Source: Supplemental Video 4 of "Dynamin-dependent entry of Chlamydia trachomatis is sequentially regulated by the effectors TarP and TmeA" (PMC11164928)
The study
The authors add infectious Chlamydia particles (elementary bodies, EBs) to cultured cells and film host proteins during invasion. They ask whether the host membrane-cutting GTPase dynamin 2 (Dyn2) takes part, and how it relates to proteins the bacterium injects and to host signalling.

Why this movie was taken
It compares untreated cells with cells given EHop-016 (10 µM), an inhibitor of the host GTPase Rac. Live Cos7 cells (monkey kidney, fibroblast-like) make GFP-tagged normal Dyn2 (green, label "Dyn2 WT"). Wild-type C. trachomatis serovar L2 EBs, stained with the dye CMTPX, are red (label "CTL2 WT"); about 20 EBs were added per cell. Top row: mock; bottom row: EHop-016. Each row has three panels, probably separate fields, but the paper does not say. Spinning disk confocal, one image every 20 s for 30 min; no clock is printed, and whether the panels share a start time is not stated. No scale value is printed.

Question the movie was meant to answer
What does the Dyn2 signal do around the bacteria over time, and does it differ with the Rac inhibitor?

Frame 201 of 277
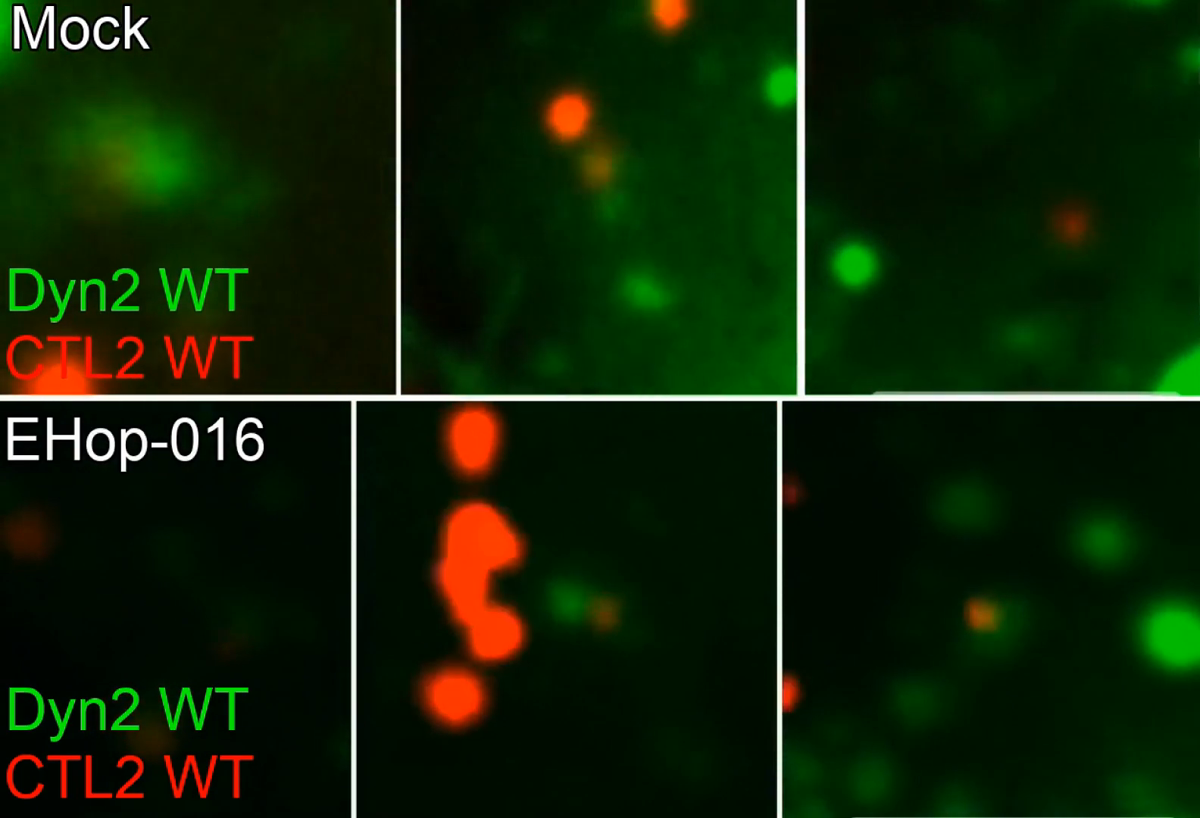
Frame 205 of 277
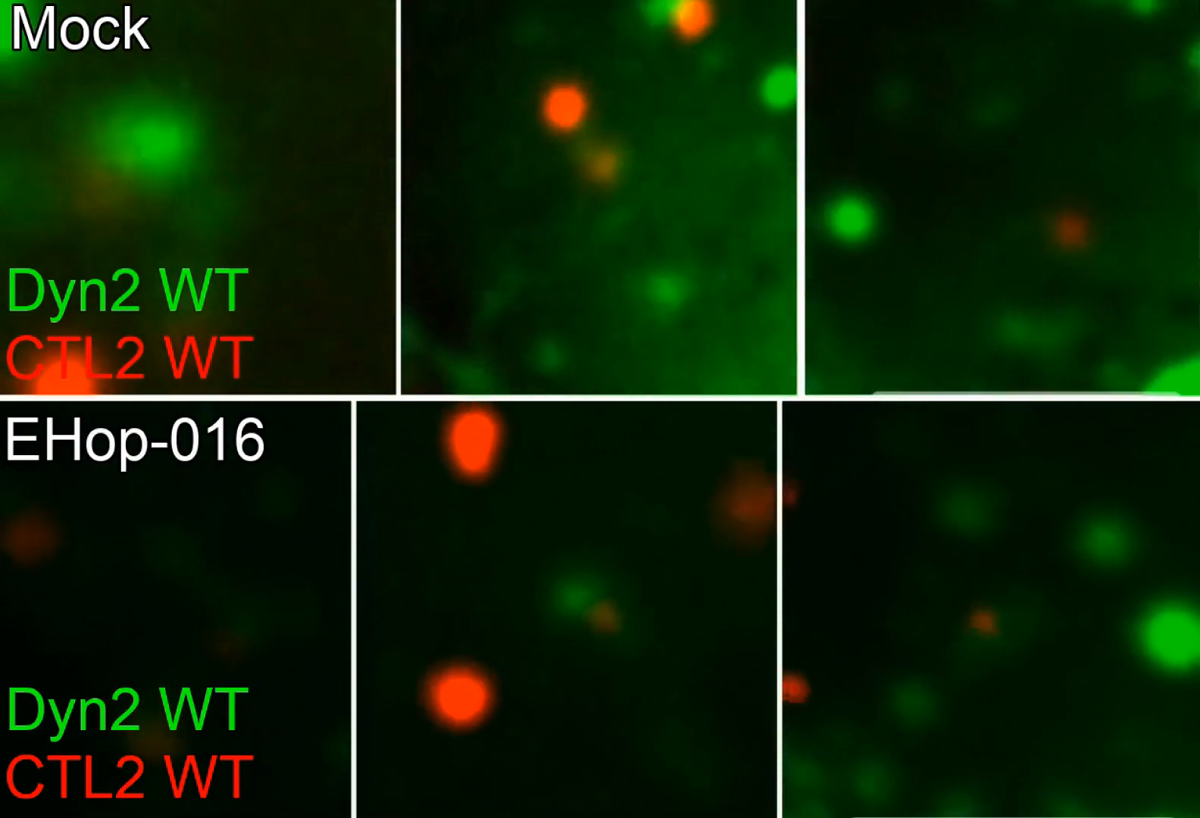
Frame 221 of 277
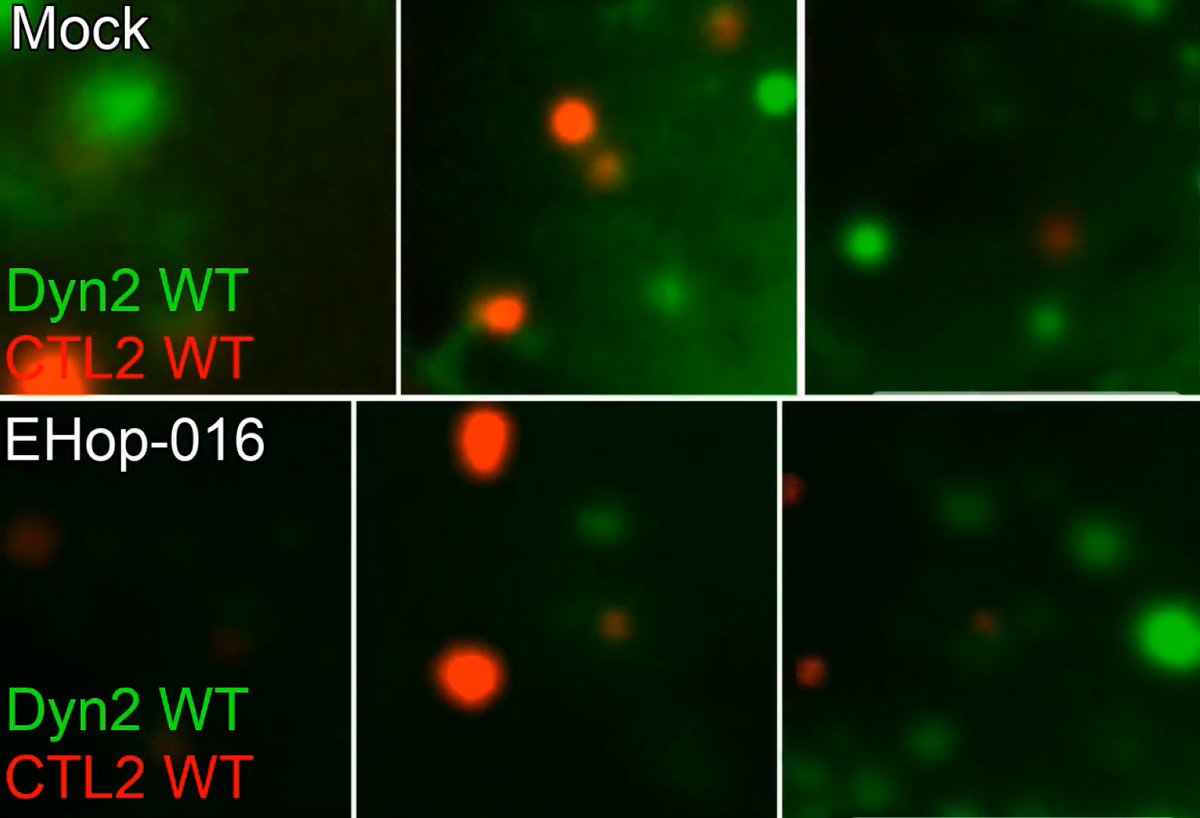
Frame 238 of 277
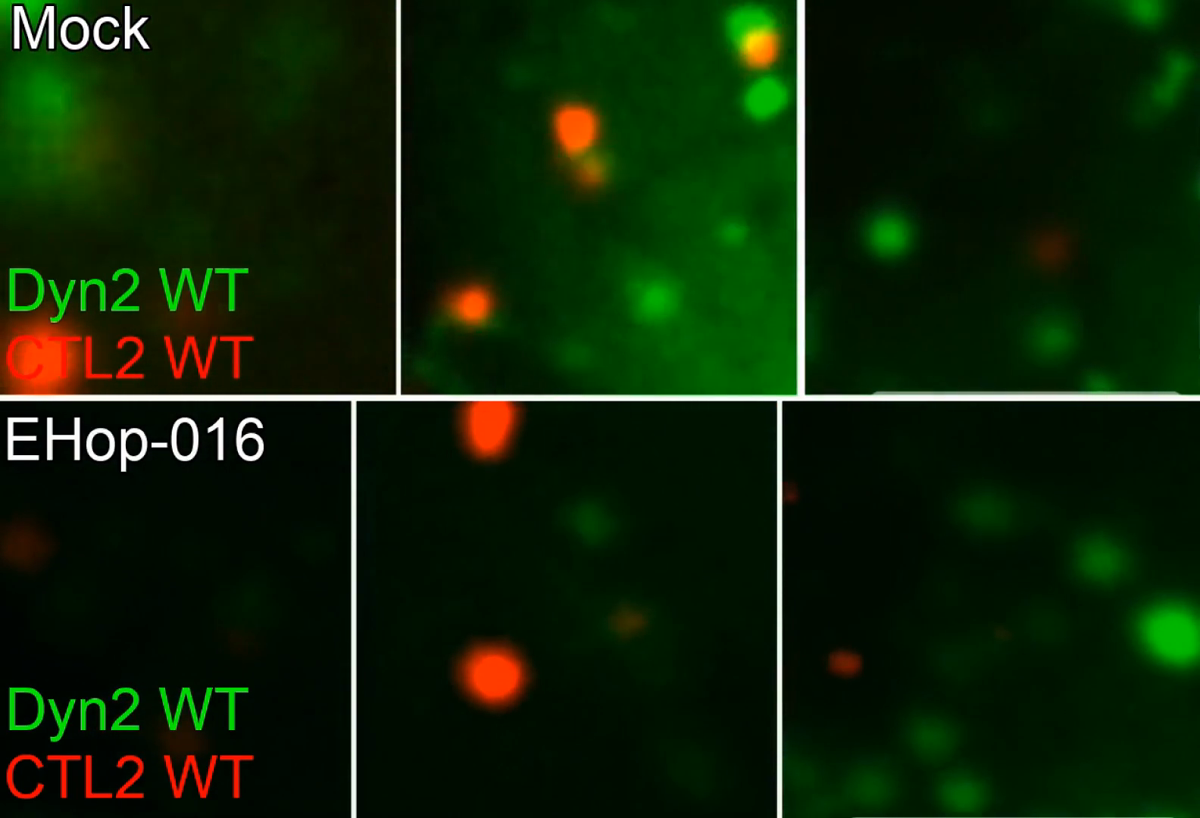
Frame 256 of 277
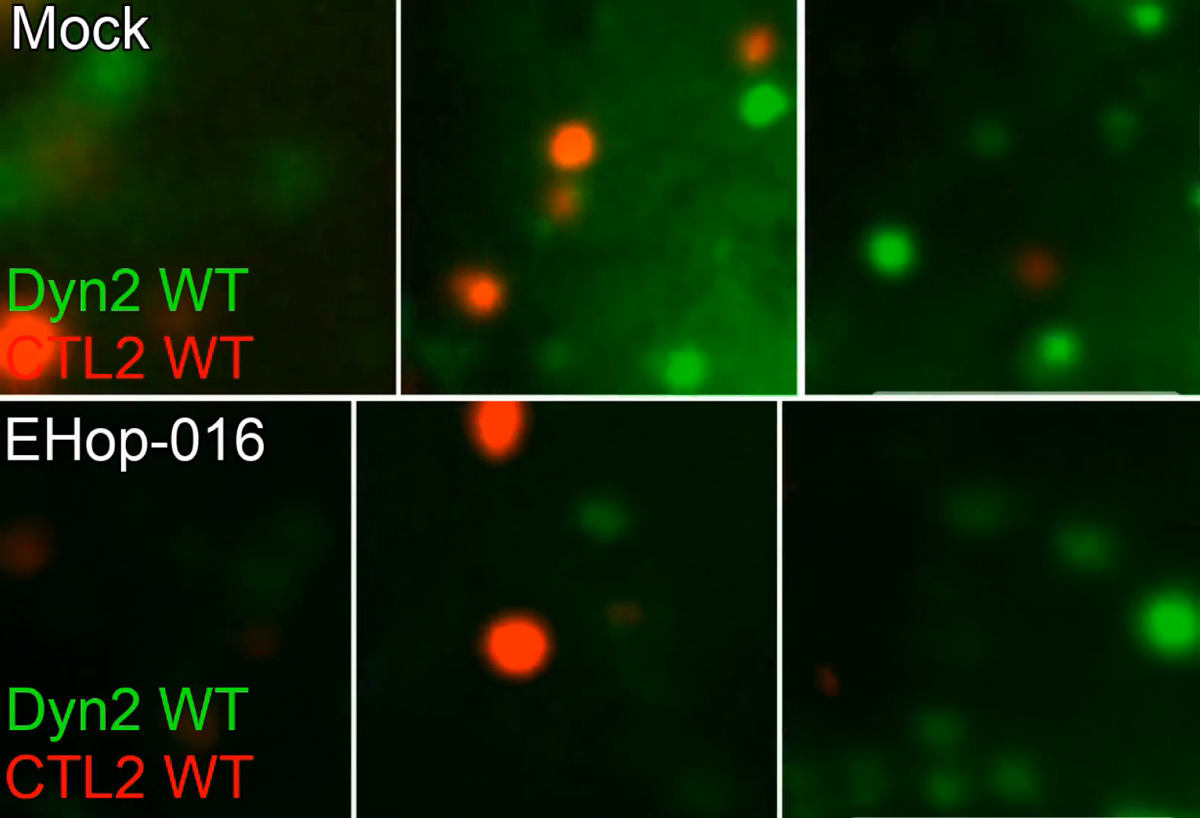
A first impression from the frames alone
One particle gains and loses Dyn2 twice within a few minutes. Seen: Dyn2 overlaps the particle around frames 205-211, is gone by 219-227 while CTL2 persists, caps it again at 235-242, and is gone by 250 with the particle still there. The neighbouring Dyn2 body remains bright during the second loss. Inference: Dyn2 departure need not mean finished uptake, so repeated or failed attempts are possible. A mobile Dyn2 compartment from outside the field edge, or refocusing, could also give two visits.

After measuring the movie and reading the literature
One Chlamydia particle attracts dynamin twice in succession
In two of six followed cases in one movie, a Chlamydia particle gained a cap of the host membrane-cutting protein dynamin 2, lost it and dimmed, then 2 to 15 minutes later brightened and gained a second cap; whether the first visit was a failed entry is untested.

What cannot be tested comes first: there is no outside-only label, no depth and no actin, so whether the first dynamin visit was a failed entry is open.

Seen. After removing duplicate frames I followed one red object at the top of the middle mock field. A Dyn2 cap builds from frame 202, peaks at 211 and has nearly gone by 214. For six images (217-232, about two minutes) cap signal is zero while the particle stays visible but dim. A second cap appears at 235, peaks at 238 and is gone by 244, the particle still there. Nothing is left where it had been, which argues against a second bacterium landing on it, though two stuck together cannot be excluded. The red signal halves as the first cap leaves, recovers as the second arrives, and falls again.

A second particle, in the right mock field, is capped around 89-121, dim and cap-free for about fifteen minutes, then brightens at 259 and is capped from 262 to the end. Altogether 2 of 6 particles whose cap clearly ended gained another; the other four, followed briefly or fading, did not. Video 5 has only ambiguous cases.

Both double-visit particles move about three times faster while capped, cap behind. This is not a rule: in a neighbouring single-visit particle the cap was behind in 0 of 5 images.

Controls. A time offset between channels was a real worry, but focus jitter shows in red and green in the same image (correlation 0.71 at zero lag). That jitter does not explain the second visit: at frame 235 another particle dims while this one brightens. Local height change remains the main rival, strongest for the second particle, where a nearby green spot brightens first.

Inferred. Two Dyn2 episodes on one particle is the best reading (~60%). Failed uptake with retry, and a burst on an already internal vacuole, are about equally possible.

The paper ends an event at loss of bacterial fluorescence and averages single peaks. Its own plots hold hints that the passages I read do not discuss: a partial rebound in Supplementary Fig 1, and, in TarP-mutant kymographs in Supplementary Fig 4d, a later Dyn2 band and returning bacterial signal after the 'completion' arrows. Repeated dynamin peaks are known at persistent clathrin structures. What is left as new is a second full episode on a wild-type bacterium, resting on two particles in one movie.

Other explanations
1. Particle and one persistent Dyn2 structure leave and re-enter the optical section (~20%). For: red and green dim and brighten roughly together; the movie has focus jitter; in mock-3 a nearby green spot rises 47 to 131 at frames 250-256. Against: red stays clear while the cap is zero; red recovers one image before the cap is seen; panel-wide focus runs the wrong way at 235.
2. A second particle lands on, or is hidden with, the first (~15%). For: red after visit 2 is ~1.4x that between visits; a Video 5 site ends as a visible doublet. Against: no dim particle is left behind when the bright one moves off, in either case.
3. A mobile Dyn2 compartment from beyond the field edge (~5%). For: green reaches the top edge at 202-205 and 235. Against: visit 2 continues inside the field, cap moving with the particle; mock-3 is away from the edge.
4. One-image channel lag (<3%). For: in edge and mock-3 the cap best fits the particle's previous position (7.0 v 11.3; 8.2 v 12.0 px). Against: lag-0 correlation 0.71, and the slow particles do not show it (EB2 best at lag 0). Green leak: rejected.

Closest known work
Nearest opened: PMC3323523 (passages). In clathrin-mediated endocytosis a persistent coated structure can host two or three scission events, each with dynamin recruitment ('non-terminal'). Same: repeated dynamin peaks at one surviving site. Left as new: a full second Dyn2 episode on a single bacterium, with return of the bacterial signal used to score entry (n = 2).
PMC11164928 (source, opened): single Dyn2 peak per event; hints in Supp Figs 1 and 4d, undiscussed.
PMC12203932 (passages): loss of EB fluorescence as uptake measure; Dyn2 recruitment not sufficient in mutants; no repeats in the passages read.
PMC3236215 (passages): dynamin 2 affects Listeria actin comets; no repeated visits in what I read.
PMC7845632 (passages): N-WASP at Chlamydia is transient; fixed cells.
PMC10571596 (preprint of source) and PMC7526919: found, not opened.

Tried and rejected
Rejected causes: colour leak, one-image channel lag, whole-panel focus for visit 2.
Claim withdrawn: that Dyn2 visits in general push the particle from behind; EB2 gave 0 of 5 images with the cap behind and the middle neighbour 1 of 2.
Failed or uninformative: first trace ran out of memory; automatic linking was swamped by borders and labels; in a check the EHop-1 trace was contaminated by the printed label and the EHop-2 track missed its particle, so their single visits rest on; the EB2 track jumps to its neighbour near frame 247; red aggregates could not test channel timing. Video 5 cases not clean. Drug effect on second visits not assessable (0 of 3 v 2 of 3, short follow-up). No pixel size, so no speeds in micrometres.

